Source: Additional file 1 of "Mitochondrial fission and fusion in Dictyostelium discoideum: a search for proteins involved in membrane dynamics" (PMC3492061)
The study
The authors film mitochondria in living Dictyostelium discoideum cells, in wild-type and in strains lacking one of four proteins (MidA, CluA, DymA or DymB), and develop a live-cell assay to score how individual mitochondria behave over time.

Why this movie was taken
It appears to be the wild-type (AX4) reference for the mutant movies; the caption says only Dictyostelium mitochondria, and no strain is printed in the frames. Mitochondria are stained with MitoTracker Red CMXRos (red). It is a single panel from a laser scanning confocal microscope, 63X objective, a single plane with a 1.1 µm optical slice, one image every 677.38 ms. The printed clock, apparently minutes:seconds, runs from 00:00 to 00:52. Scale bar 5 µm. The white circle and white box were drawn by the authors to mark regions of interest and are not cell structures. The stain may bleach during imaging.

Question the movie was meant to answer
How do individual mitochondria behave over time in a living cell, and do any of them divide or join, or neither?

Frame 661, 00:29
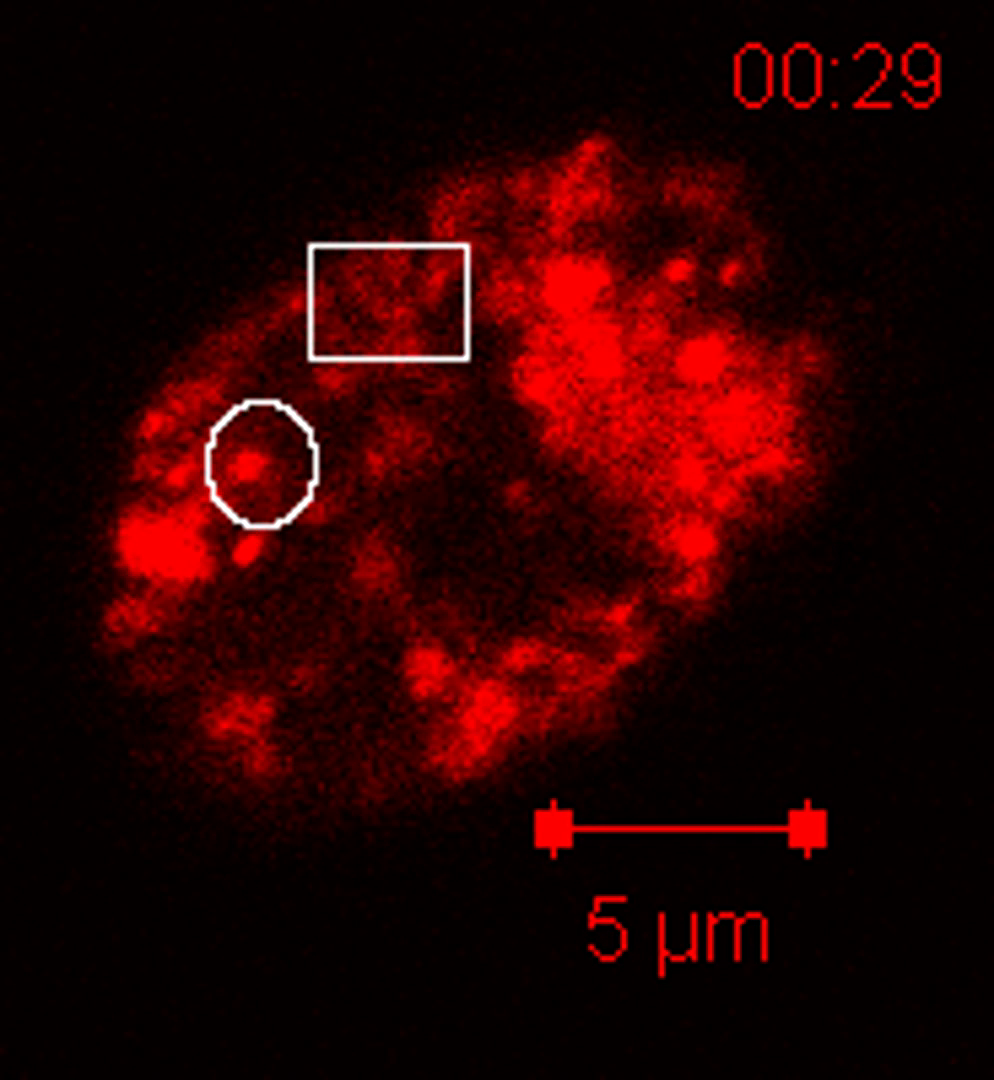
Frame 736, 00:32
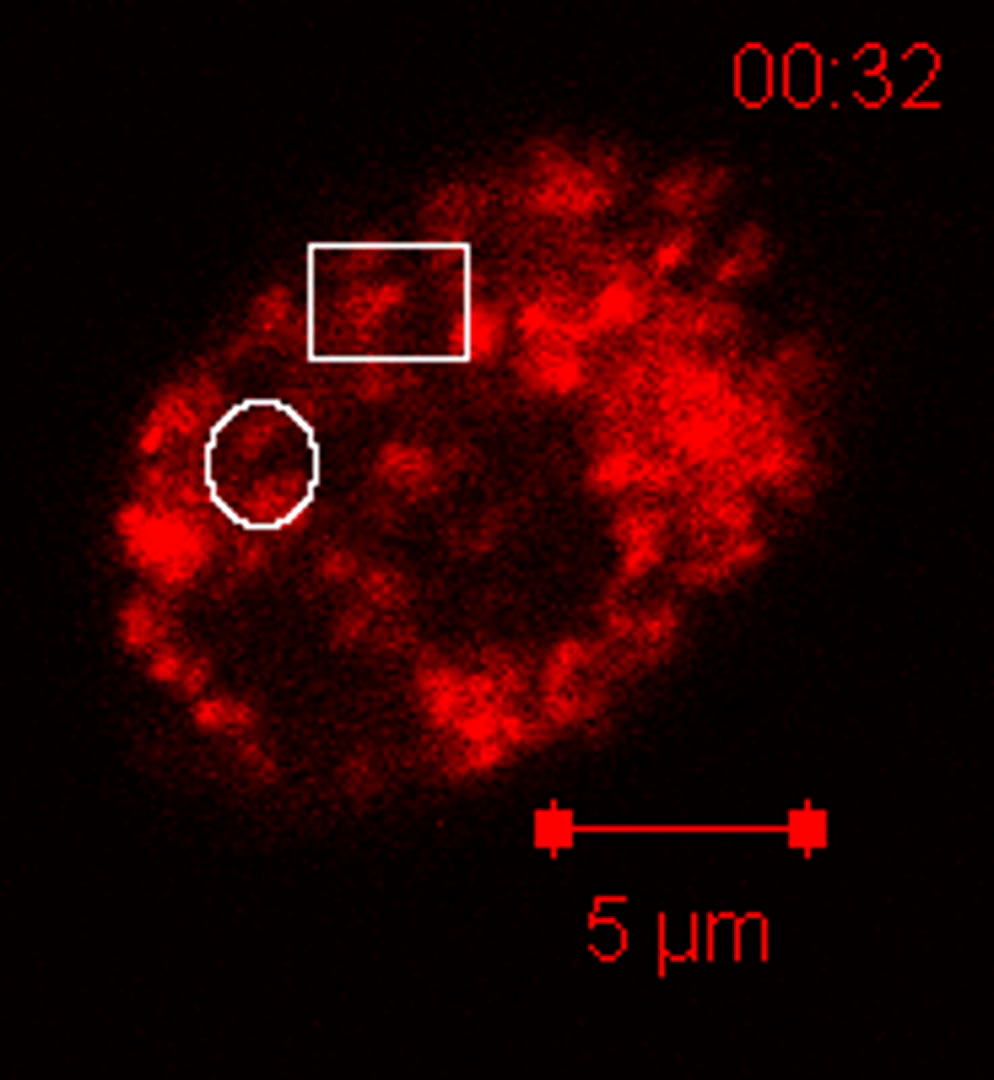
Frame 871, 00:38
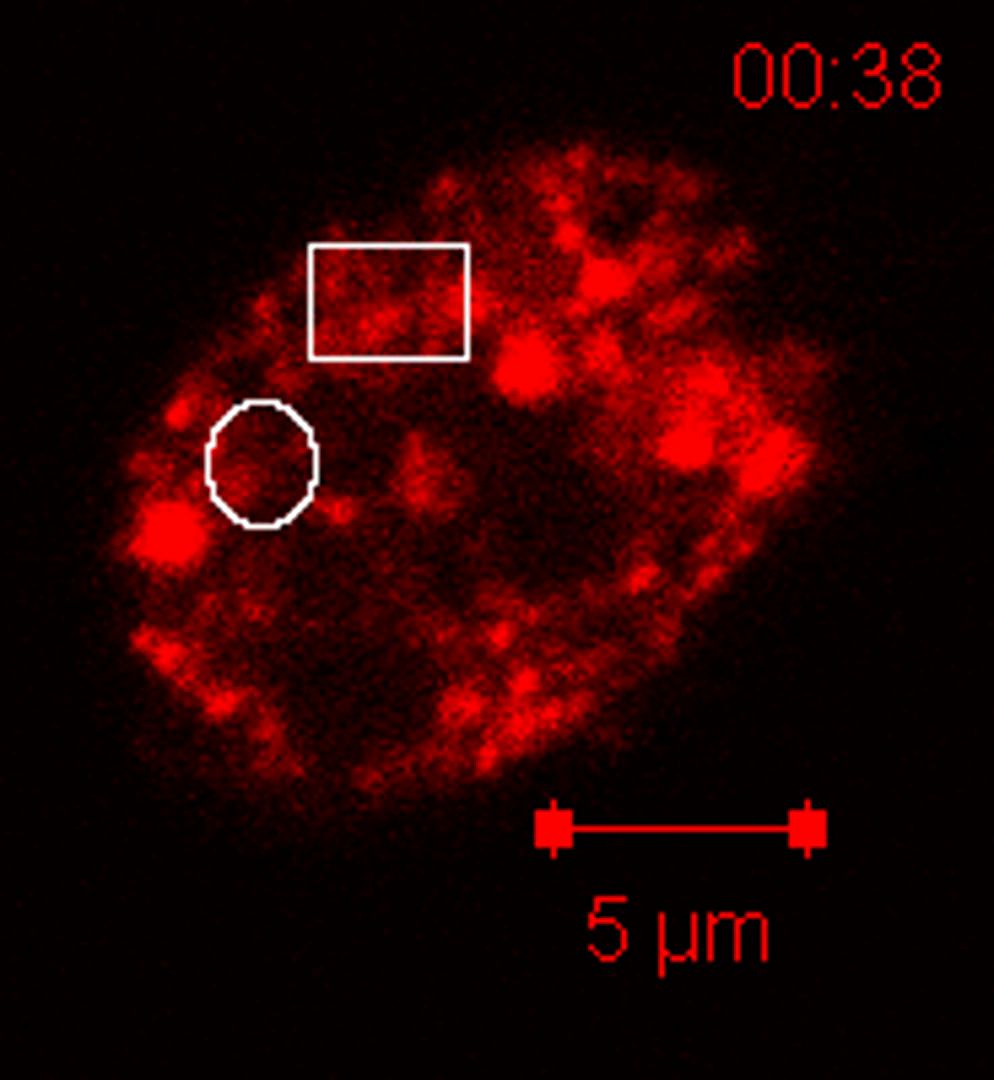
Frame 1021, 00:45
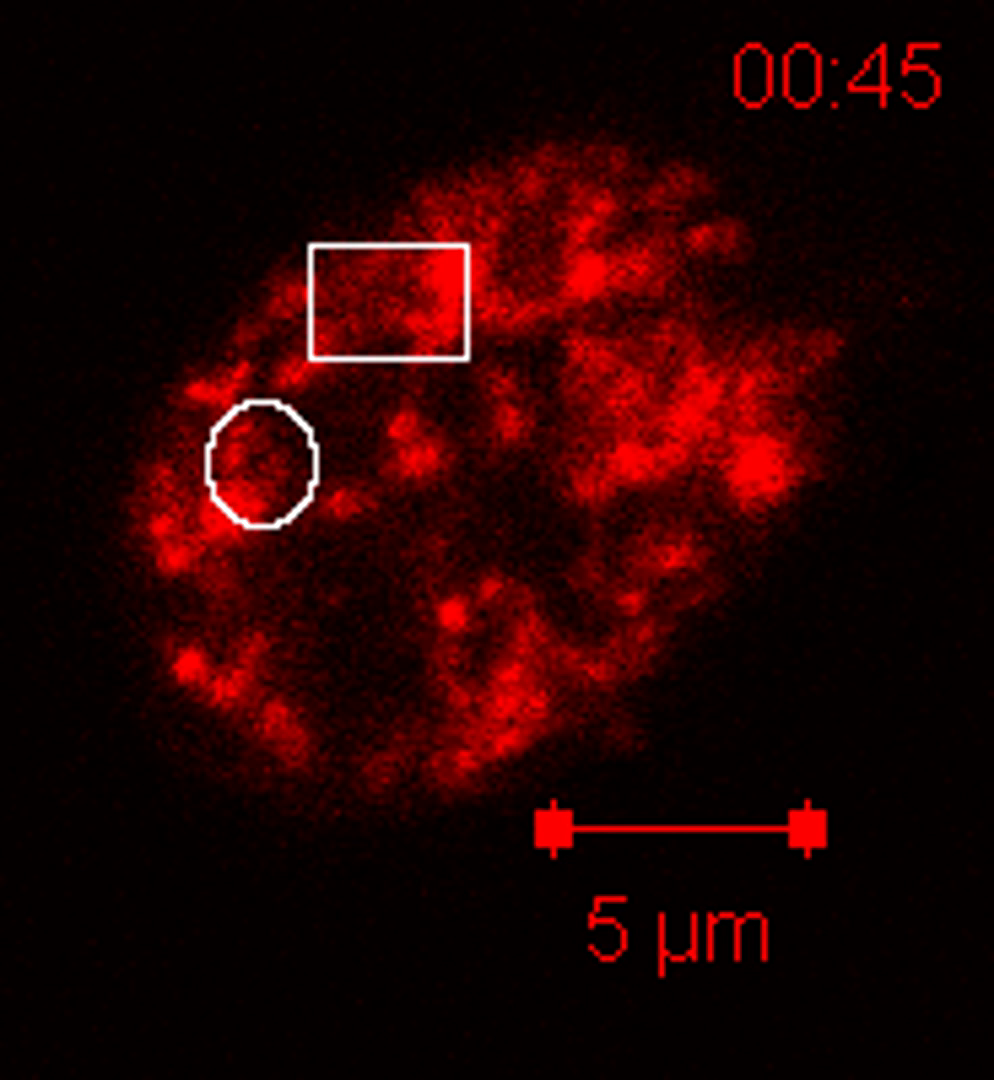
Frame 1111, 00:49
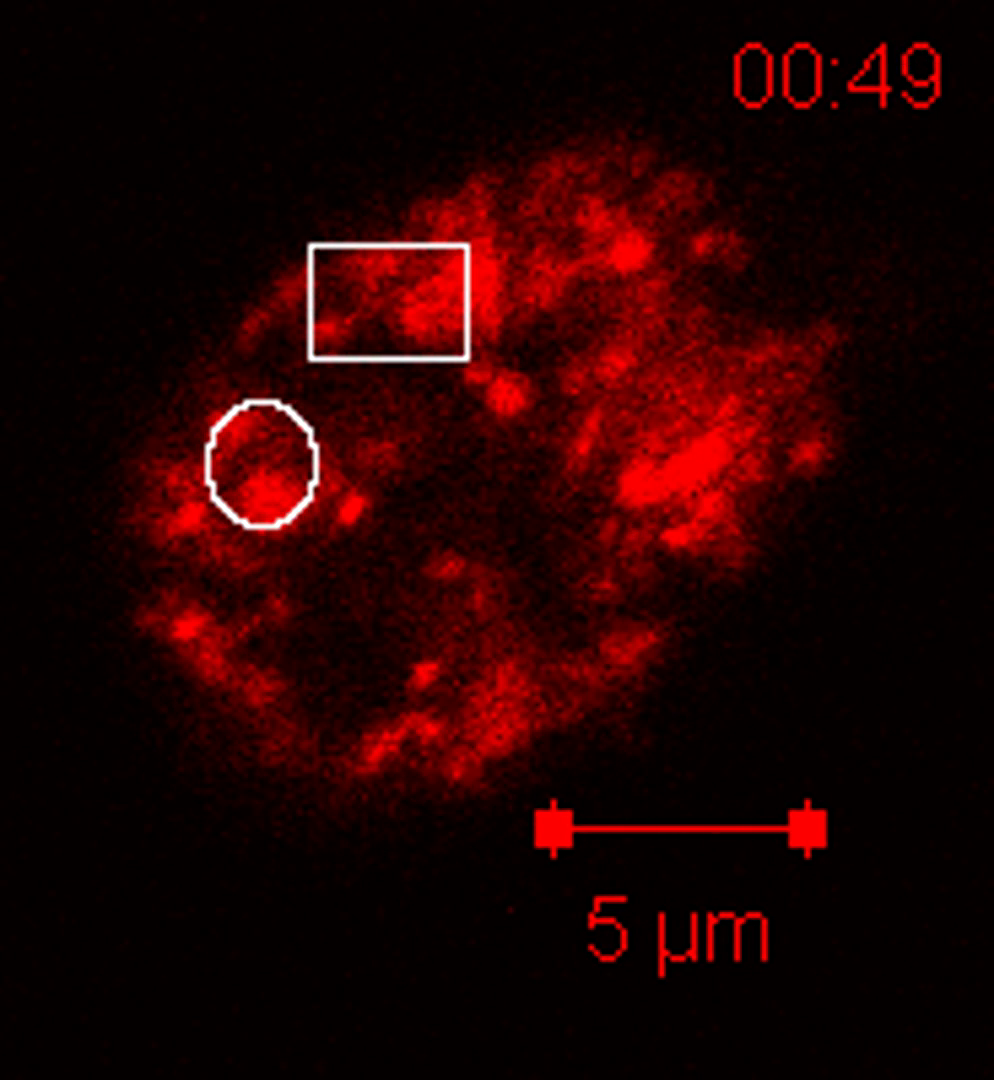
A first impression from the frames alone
Two mitochondria become one rod that rounds up, stays whole for seconds, then stretches and rounds again. Seen: neighbouring bodies at 00:34 are replaced by a slanted rod at 00:36 and a bright round body at 00:37-00:38. A dimmer, longer body lies there at 00:40, and a compact one again at 00:43. The notes find the joined area matches the two parts, then drops by about 40% after 00:39. Inference: probable fusion with rounding afterwards. The later stretching and loss of area could be a partial exit from the slice, or a transient fusion that released material.

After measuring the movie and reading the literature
Two mitochondria merge to one blob, fusion unproven
In one living amoeba, one pair of stained mitochondria really does come together into a rod and then a round blob for a few seconds, but equally good separations are found in the same film and single blobs swell, shrink and vanish too, so one thin slice cannot show whether this pair truly fused.

Fusion cannot be tested in this file: it would need matrix mixing, unclipped intensities and depth. What can be shown is one meeting of one pair in one cell.

The film contains 80 real images shown repeatedly. Around clock 00:34 a small mitochondrion and a larger one are separated by a deep dark valley. The small one travels toward the larger, touches it one image later, and in the next image there is a single slanted rod without a valley. Within two further images it is round, aspect ratio 1.05. Its area, 1.00-1.10 µm², is close to the parts together, 1.13 µm². It stays undivided for five images, about 3.4 s. So the first reader's description holds.

Does this mean fusion? It fits the authors' visual criterion. But 69-96% of core pixels are clipped, so a boundary inside would be invisible. The body then swells to 1.49 µm², falls 39% to 0.91, recovers to 1.32, and is absent from the slice by frame 1005; its 'stretch' coincides with contact with a neighbour. Other bodies followed in the same film change as much: one goes 1.75, 0.66, 1.26 µm² in successive images, another from 0.70 to nothing in two. Passage through the 1.1 µm slice, with overlap, is the simplest account of the later loss. No released fragment was identified.

I then asked how special the joining is. A strict detector (separate partners of at least 0.2 µm², conserved area, rod then round, one body for five images) finds this event. In the main movie it gives 4 joins and 4 separations in 0.90 min; with looser limits, 12 and 16. The paper reports 0.95 fusions per minute, so many hits are probably overlaps or segmentation errors. Two results weaken that reading. Truly balanced fusion and fission would also look symmetric. And over all five movies the strict count leans toward joins, 10 to 6, although the numbers are too small to decide. Six of those ten joins lose at least 40% of area within five images, so the later loss is no special mark.

The source paper already claims fusion from this kind of evidence. Its caption marks a different fusion in this movie, at 15-16 s, and its z-stack control is stated but not shown. Later papers from the group score by similar appearance; fusion followed by fission, checked with photoactivated GFP, is known in mammalian cells.

Verdict: a real, well-resolved encounter, about 40% likely to be true fusion; transient release is unsupported. What is new is one unmarked example of the paper's own headline result.

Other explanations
1. Apposition or stacking of two intact mitochondria (about 45%). For: 1.1 µm slice against bodies about 0.6-1.2 µm wide; 4 joins against 4 separations; the author-circled cluA- pair merges into one mask and separates again. Against: round disc larger than either part; no valley for five images.
2. Small partner leaves the focal plane as it arrives while the larger one comes into focus (about 12%). For: single bodies vary by 15-40%. Against: the small body is seen travelling to and touching the larger one, and the rod spans both.
3. Transient (kiss-and-run) fusion with later release of material (about 4%, counted within the 40%). For: area drop at k59-61. Against: no released body of matching size was identified; area regrows at k63; the right-hand neighbour was visible before the drop.
4. Encoding, splicing or bleaching artefact (<2%). Repeated frames are display padding only and intensity decays smoothly.

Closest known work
NEAREST: PMC3492061 (opened): same organism, stain and movie, same type of event claimed as fusion. Left as new: only one unmarked example with its shape and area course.
PMC4801864 (opened at passages): same group, same slice; fusion scored when two mitochondria approach, move together and become one; no matrix-mixing test in the passages read.
PMC7016976 (opened at passages): same type of scoring in AX4 and FszB-GFP cells; no rounding or area course seen.
PMC13585573 (opened at passages): newer 2-D imaging (0.13 s per image) in AX4 and FszA/FszB overexpressors; fusion again scored by appearance.
PMC3359327 (opened at passages): HeLa and MEF cells, fusion followed by fission ('kiss and run') as a common pair, checked against photoactivated GFP; closest for the transient-fusion reading, but another organism and with the check missing here.
PMC9409391 (searched for three terms, no match; not used).

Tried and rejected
Thresholds 130-170 merged the bodies with the crowd, so 190 and watershed splits were used. Peak-based detector: 334 joins, 327 reversed, mostly noise peaks. Prominence version gave no output. Valley version: main 205 joins against 165 reversed; midA- 83/88, dymA- 55/53, dymB- 151/142. Area-conserving version: main 22/21, midA- 8/6, dymA- 6/5, dymB- 9/11, inflated by duplicates and replaced by a check. A check without duplicates: main 12/16, midA- 7/5, cluA- 5/7, dymA- 5/4, dymB- 8/5 (total 37/37); both parts >=0.2 and 5 images: 7/7, 3/0, 3/2, 2/0, 3/2 (18/11); rod then round, 5 images: 6/5, 4/0, 2/3, 1/0, 1/2 (14/10); all limits: 4/4, 2/0, 2/1, 1/0, 1/1 (10/6). The lean toward joins under stricter limits speaks mildly against my overlap reading. The all-body tracker (falls of at least 40% over 4 images in 14.8% of cases) has badly linked tracks and is only supporting. The first left-body control was cropped by its window and replaced in a check.

